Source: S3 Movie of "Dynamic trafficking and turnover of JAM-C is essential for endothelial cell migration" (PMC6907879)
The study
The authors examine how the junctional adhesion molecule JAM-C is trafficked and turned over in cultured human umbilical vein endothelial cells (HUVECs), using tagged wild-type and mutant receptors, light and electron microscopy and proximity labelling.

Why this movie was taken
It films a mutant, Quad-K, in which all four lysines of the cytoplasmic tail (potential ubiquitylation sites) are changed to arginine; a companion movie films the wild-type receptor. HUVECs were transfected with murine Quad-K JAM-C carrying EGFP in its extracellular part, so the single greyscale channel reports the tagged receptor. Bafilomycin (100 nM), which blocks the acidification needed for lysosomal degradation, was added at t = 0. Single panel, time-lapse confocal, each frame a maximum intensity projection of a z-stack. The printed clock runs from 00:00 to 43:56 (read as min:s), 41 frames, so about 66 s apart; the methods state 45 s for such time lapses. No scale bar in the frames.

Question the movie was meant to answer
Where is the lysine-mutant JAM-C in the cells after bafilomycin is added, and does its distribution change over time?

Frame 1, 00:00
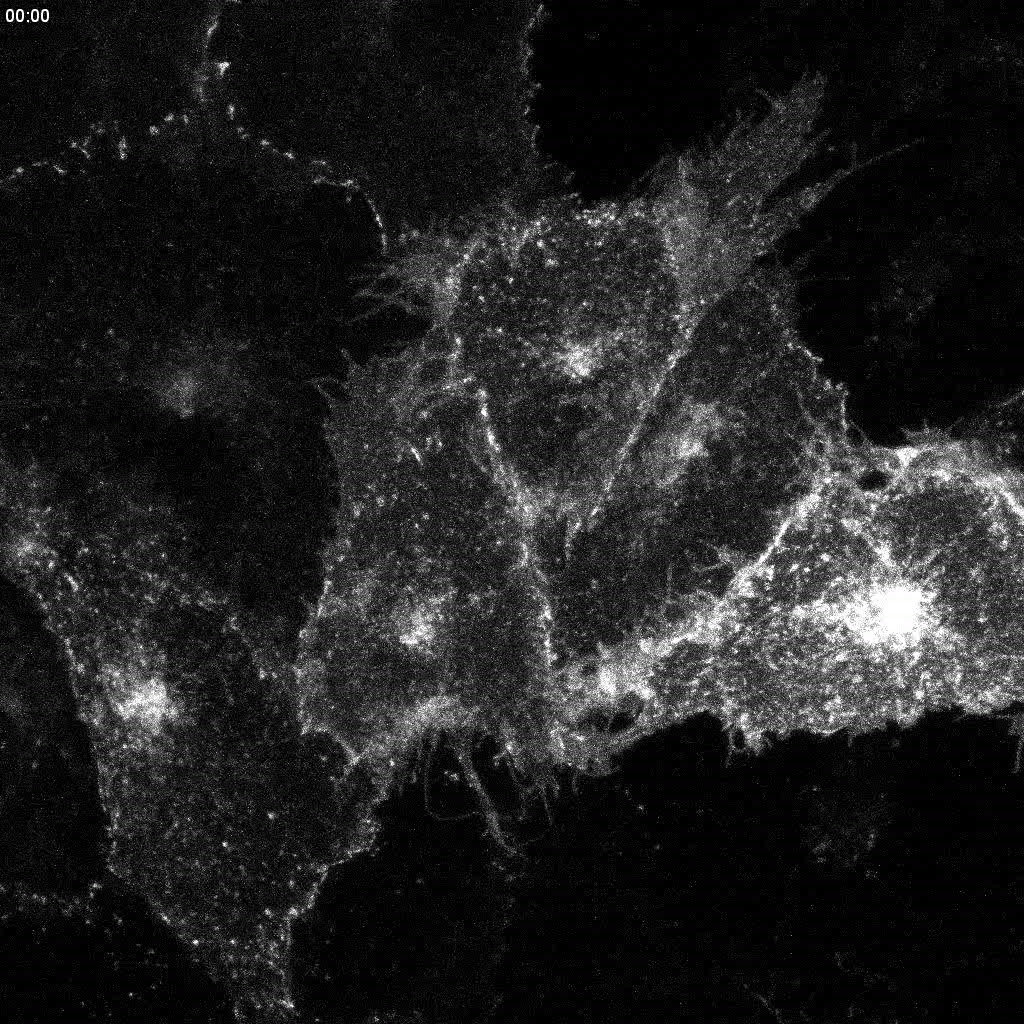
Endothelial cells hold their neighbours through junctional receptors such as JAM-C, whose extracellular domains bind JAM partners on the adjacent cell. The junctional pool is not fixed: receptor is made, delivered through the Golgi, endocytosed, then recycled or degraded. For many membrane receptors, ubiquitin on tail lysines directs sorting into multivesicular bodies and on to lysosomes. Quad-K lacks those lysines. With bafilomycin blocking lysosomal degradation, receptor still taking that route should build up in vesicles, while receptor that avoids it should stay at the surface. EGFP faces the lumen of endosomes, so neutralising their acidity could also brighten vesicles without more receptor arriving.

At the start, Quad-K reaches the surface and junctions: it lines cell-cell borders, continuous in some places and beaded in others, and spreads over the plasma membrane, outlining thin protrusions and fibres at free edges. Each clearly expressing cell also holds a compact, probably juxtanuclear pool, likely Golgi or recycling endosomes, plus scattered puncta that may be vesicles or surface clusters. Expression is mosaic; the brightest cell has a saturated central pool and may be overloading its secretory pathway, so moderate expressers are the better guide. Dark areas may be non-expressing cells or gaps. This is the baseline, before bafilomycin can have acted.

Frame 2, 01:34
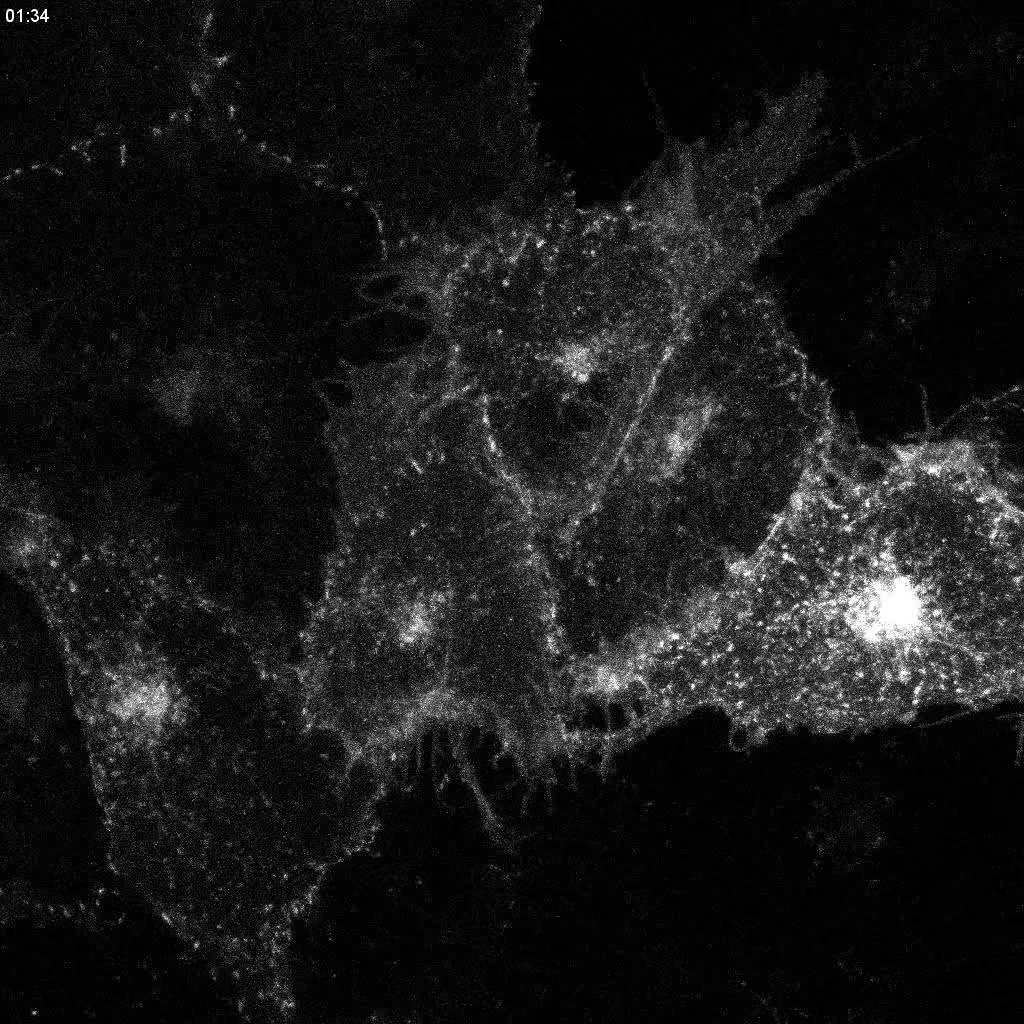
Within a minute and a half the endothelial cells remodel their edges, but Quad-K keeps its basic distribution: the same borders, surface membrane and central pools are still labelled. The brightest cell loses most of the short fingers it extended over its neighbour, and its shared border is less prominent. Thin processes now stand out at some free margins, and gaps open among the fibres along the lower edge. This is probably ordinary actin-driven protrusion and retraction, carrying surface receptor with it.

In that cell, discrete puncta now stand out from a weaker membrane haze; moderate expressers show no comparable shift. New lysosomal build-up is unlikely this early. Brisk endocytosis or the first loss of endosomal acidity, relieving EGFP quenching, could contribute. Signal falls by about a quarter in bright and dim cells alike while fine borders stay sharp, so this loss is probably in the imaging rather than in the receptor; an even loss would not by itself raise the contrast of the puncta. Still, one interval in one overexpressing cell cannot show that Quad-K is leaving the surface.

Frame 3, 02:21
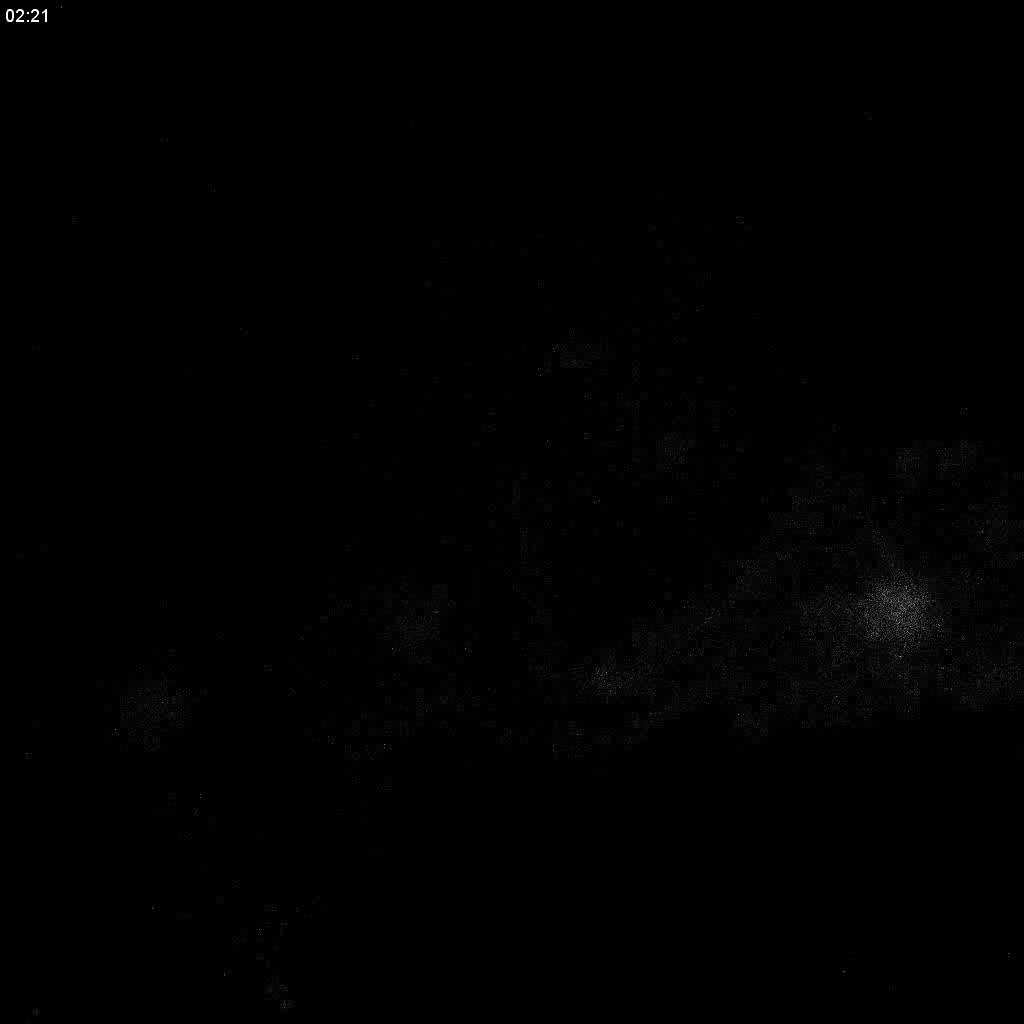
The endothelial cells have almost certainly not lost their Quad-K. Signal collapses in every cell at once within 47 seconds, far faster than a membrane receptor could be internalised and destroyed, and bafilomycin should oppose lysosomal loss and, if anything, brighten EGFP in acidic compartments. The likeliest cause is that the z-stack briefly missed the cells' focal planes.

The faint residue fits this. Blurred central pools persist where they were, in the brightest cell and in several moderate expressers, while borders, puncta and fine protrusions are almost entirely lost. The central pools are concentrated and probably lie in the thicker part of each cell, so they would survive defocus best; their relative prominence is not evidence that receptor moved inward from junctions. The cells keep their places, but this frame cannot show whether Quad-K was redistributed. The milder dimming at 01:34 left borders sharp, so it need not share this cause.

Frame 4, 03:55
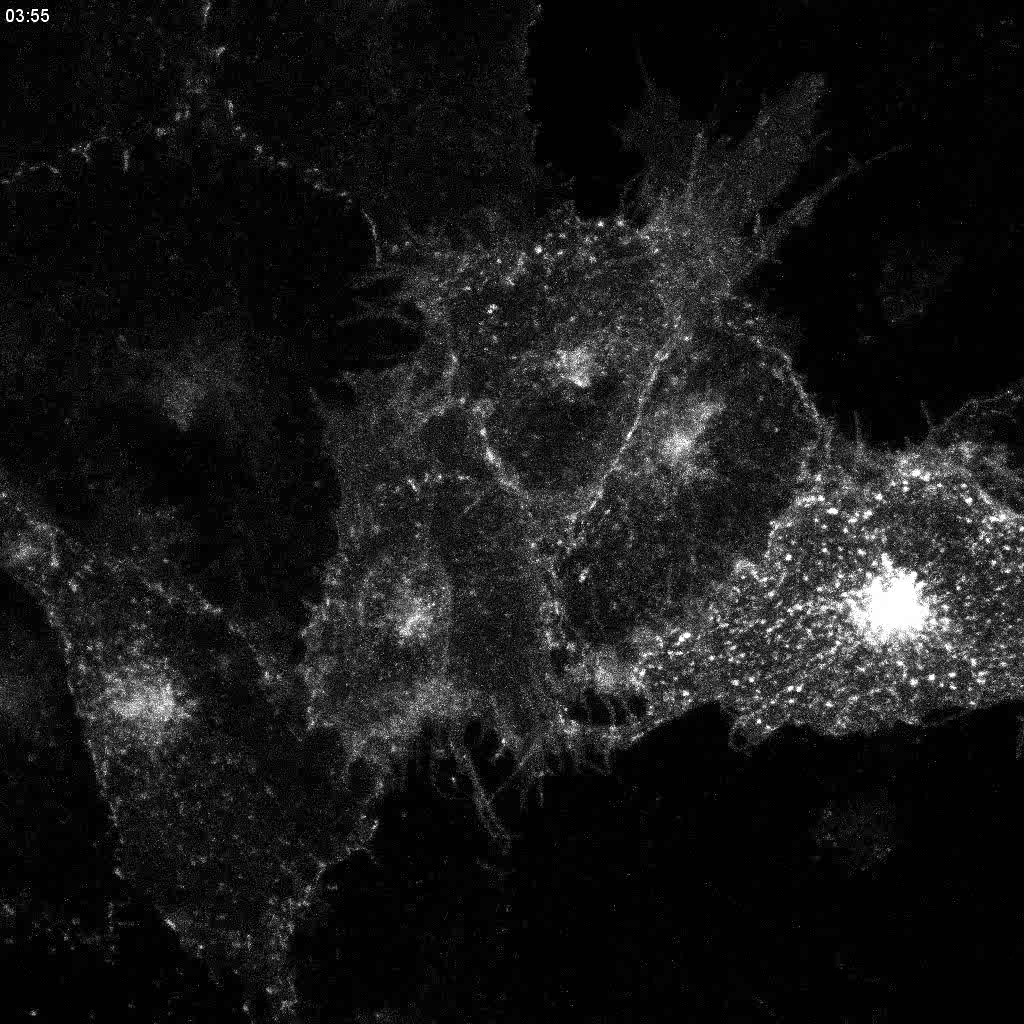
Quad-K was still in place throughout. The same borders, juxtanuclear pools and fine edge processes are visible again within 94 seconds, with their beaded and continuous stretches about where they were. Cells could not destroy and rebuild a junctional receptor pool that quickly, which supports a focus loss at 02:21. Overall signal returns to its 01:34 level, not its starting level, so the earlier dimming was a separate, lasting step.

In moderate expressers, Quad-K still lines cell-cell contacts and the surface, with a diffuse central pool and only sparse puncta, some clustered near one cell's upper margin. At about four minutes these cells show no clear movement of receptor inward.

The brightest cell is again packed with discrete puncta around its saturated pool. As they were already distinct at 01:34 and are brighter now against a matched overall signal, they are unlikely to be a one-frame artefact. They are probably endosomes or secretory carriers, made conspicuous by high expression. EGFP dequenching as acidity falls could add brightness, so this is not yet proof that receptor is accumulating.

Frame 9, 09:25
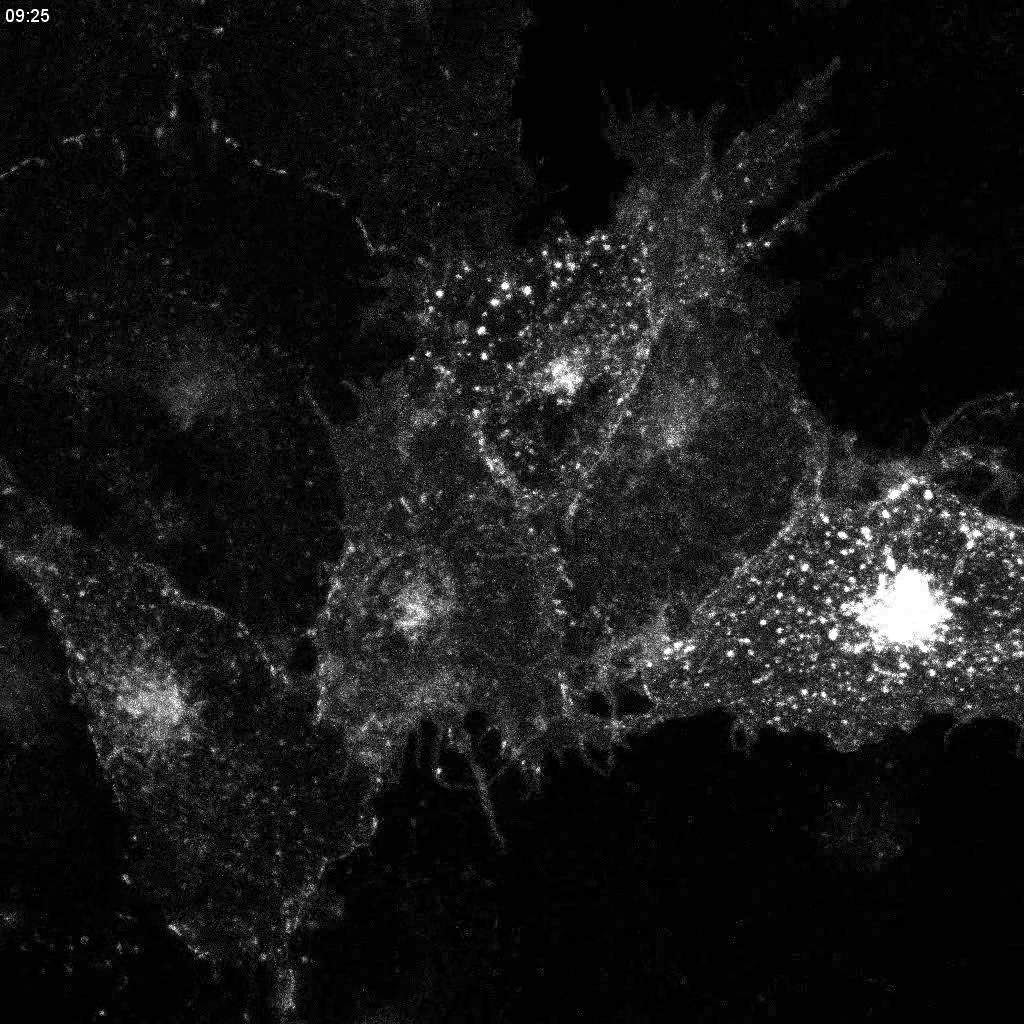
Quad-K now becomes conspicuous in vesicles in one moderate expresser, the cell enclosed by the V-shaped contact. It had few puncta until about 05:30; by 07:03 many have appeared, and by 09:25 large round ones fill its upper cytoplasm while its central pool brightens. These are probably endosomes. In other cell types bafilomycin neutralises acidic compartments only partly by 5-15 minutes (PMC12563051), so loss of acidity could be dequenching EGFP already inside them now, while continued endocytosis or fusion could add receptor and size.

The response is cell-specific. The cell below stays diffuse, and the adjacent cell across the right arm of the V goes the other way: its fine puncta and streaks fade from 07:03, and its central pool dims by roughly 30% between 05:29 and 09:25. Opposite changes in touching cells are hard to explain by focus.

In the brightest cell, puncta progressively become larger, rounder and better separated, which strengthens the case for vesicle swelling or fusion. Its ragged edge against its neighbour resolves into a thin, continuous border.

Junctional Quad-K persists, although the right arm of the V looks fainter and more beaded. Vesicles therefore form without clear surface depletion, and losing the tail lysines does not exclude the receptor from them. Whether they lie on the lysosomal route cannot be told from this channel.

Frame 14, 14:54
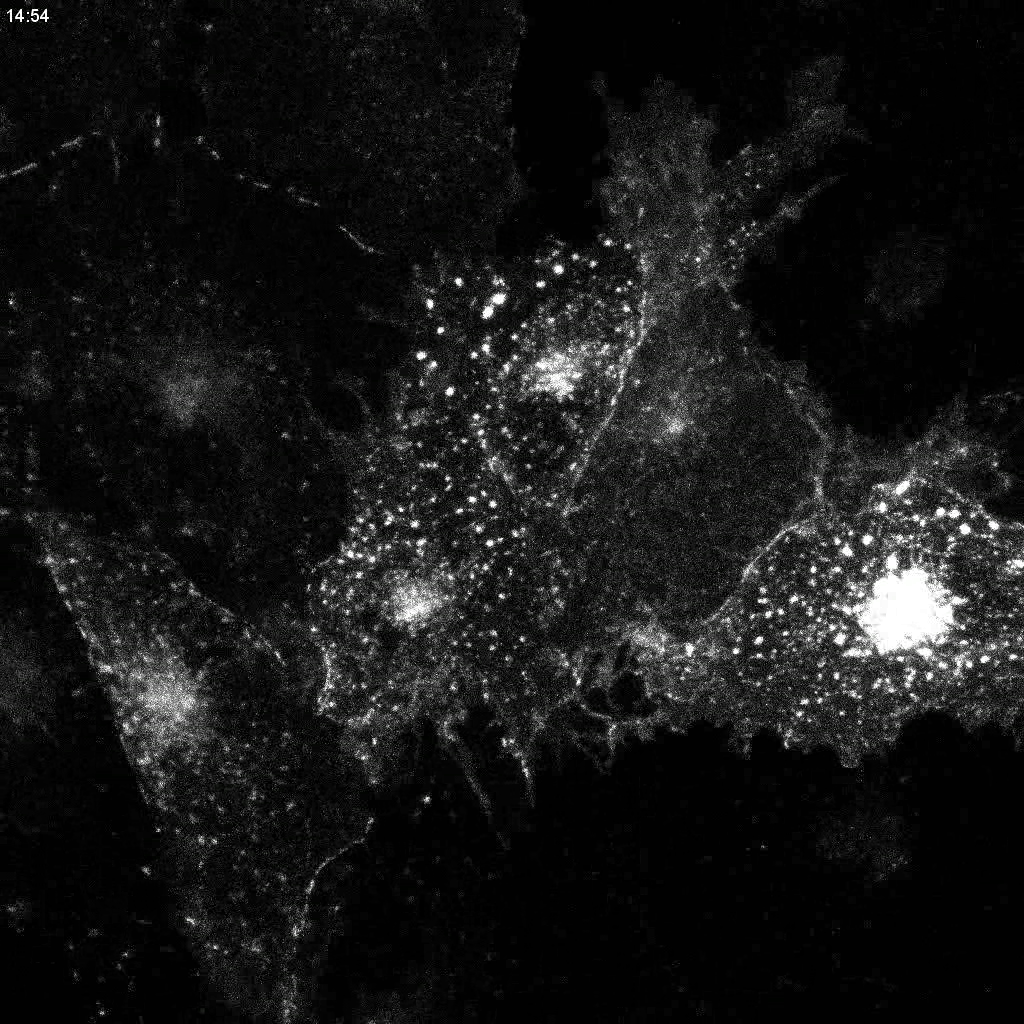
A second moderate expresser, the cell just below the V-shaped contact, now gathers Quad-K into vesicles. It is mostly diffuse until about 11:00, gains puncta from 12:33, and by 14:54 is filled with bright, round ones, probably endosomes. Its membrane haze and the beaded contact running down from the V's apex fade over the same period. EGFP dequenching could brighten vesicles but would not dim the surface, and total signal across the field is steady, which argues against bleaching, so net internalisation probably contributes.

The wave is wider than these cells. Between about 09:25 and 12:33 the elongated cell and the dim cell above it also gain puncta, smaller and fainter than those in the V cell. The cell inside the V responded about five minutes before the one below and now has some larger or clustered vesicles, while the cell to its right remains diffuse. Differences in endocytic activity, expression or drug effect could explain the stagger.

Quad-K still lines the V's right arm and the brightest cell's border as thin, sharp lines, so the arm's earlier fading was not lasting. Some free margins lose their fine spikes, and the elongated cell's outer edge retracts.

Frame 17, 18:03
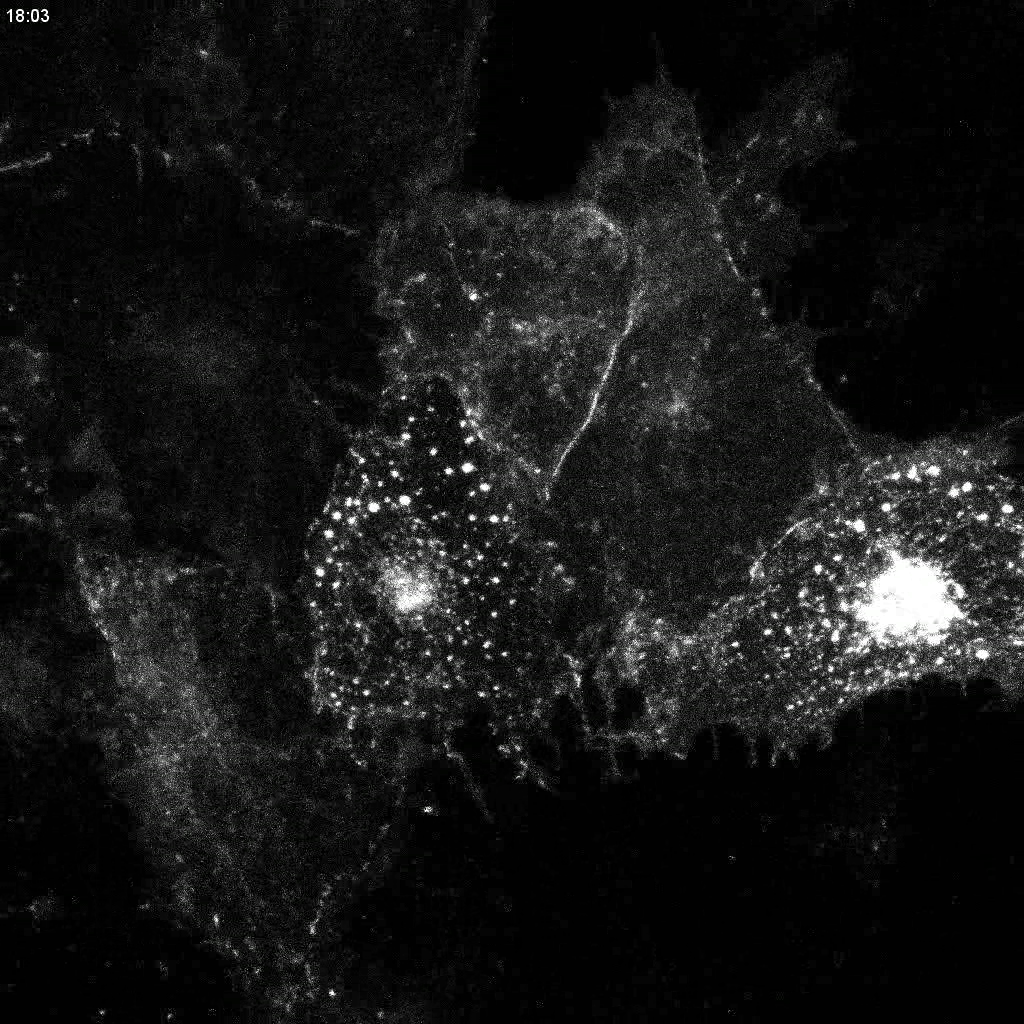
Several cells now reverse their vesicle phase. The elongated cell goes first: by 15:41 its central pool is spreading into haze and its puncta are thinning. In the cell inside the V, puncta become fewer and partly clustered by 16:28, and almost all are gone by 18:03, when its central pool is only a faint band. The dim cell above the elongated one loses its puncta and about half its pool's brightness over the same minutes. As the V cell empties, its surface haze looks more even, its V-shaped border sharpens, and its upper margin broadens into a sheet. Quad-K has probably gone back to the plasma membrane by recycling or exocytosis, though no single fusion event is visible. A focal change could hide some vesicles, but the cell below still shows crisp ones. So vesicle filling here was not steady, one-way accumulation.

The cell below keeps its pool but shows fewer, better-separated vesicles over a darker background, which fits endosome fusion with surface Quad-K still low. Its upper limit is now distinct, so some vesicles previously assigned to the V cell may have been its own.

The brightest cell stays vesicle-rich, while its lower edge retracts, leaving thin fibres.

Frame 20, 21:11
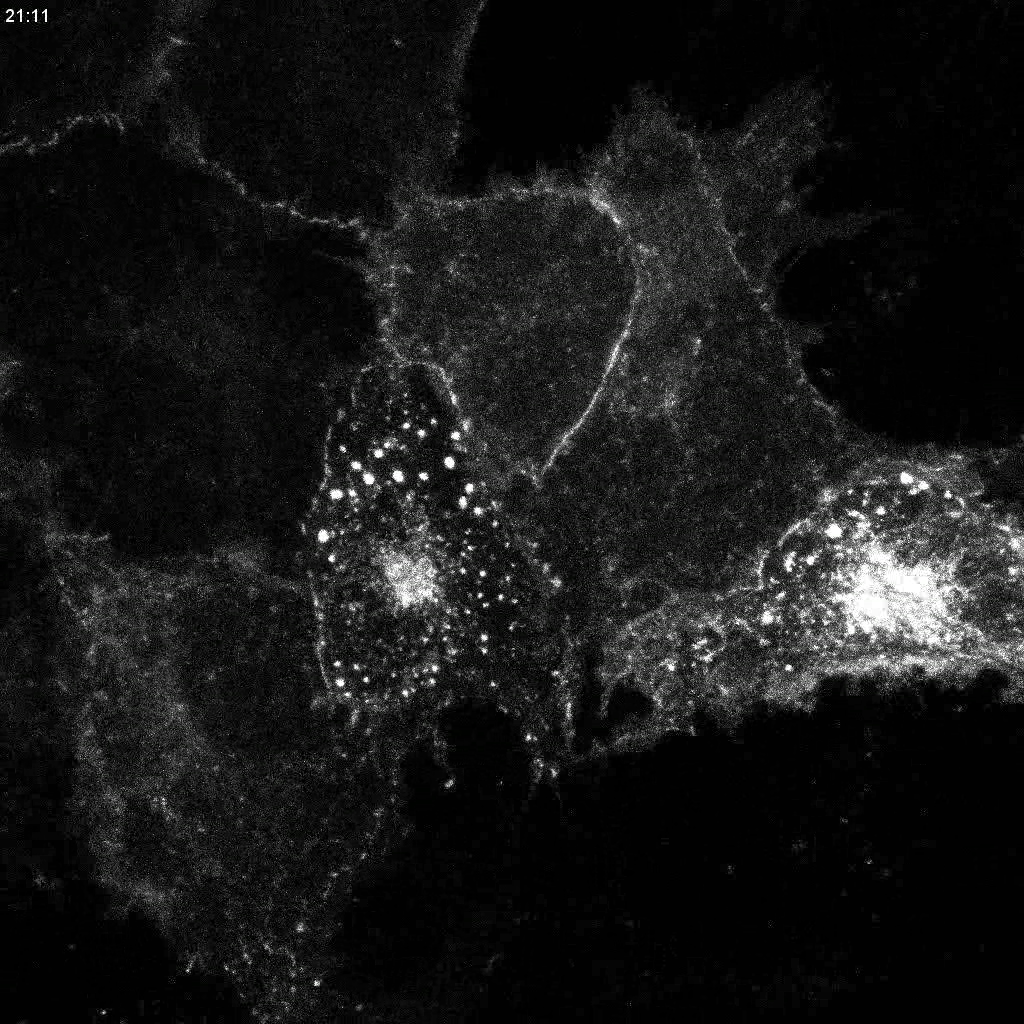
The brightest cell now seems to follow the V cell out of its vesicle phase. It is still vesicle-rich at 18:50, but by 20:24 its Quad-K puncta are fewer and more clustered, and by 21:11 its compact central pool has frayed outward. Meanwhile its lower margin replaces most of its retraction fibres with a broad, smooth lamella edged by a bright band, and its membrane haze rises. Vesicular receptor is probably being returned to a surface that is spreading again, although flattening of the cell or folding at its edge could also change these signals.

The V cell's reversal has held: its pool is gone, its haze is even, and its border is nearly continuous around the top and right side. The cell below keeps crisp vesicles and its pool, so defocus cannot explain the losses elsewhere, yet Quad-K now also outlines its sides. Distant borders sharpen too, perhaps partly through focus. Despite bafilomycin, Quad-K still shows no steady vesicular build-up across these cells.

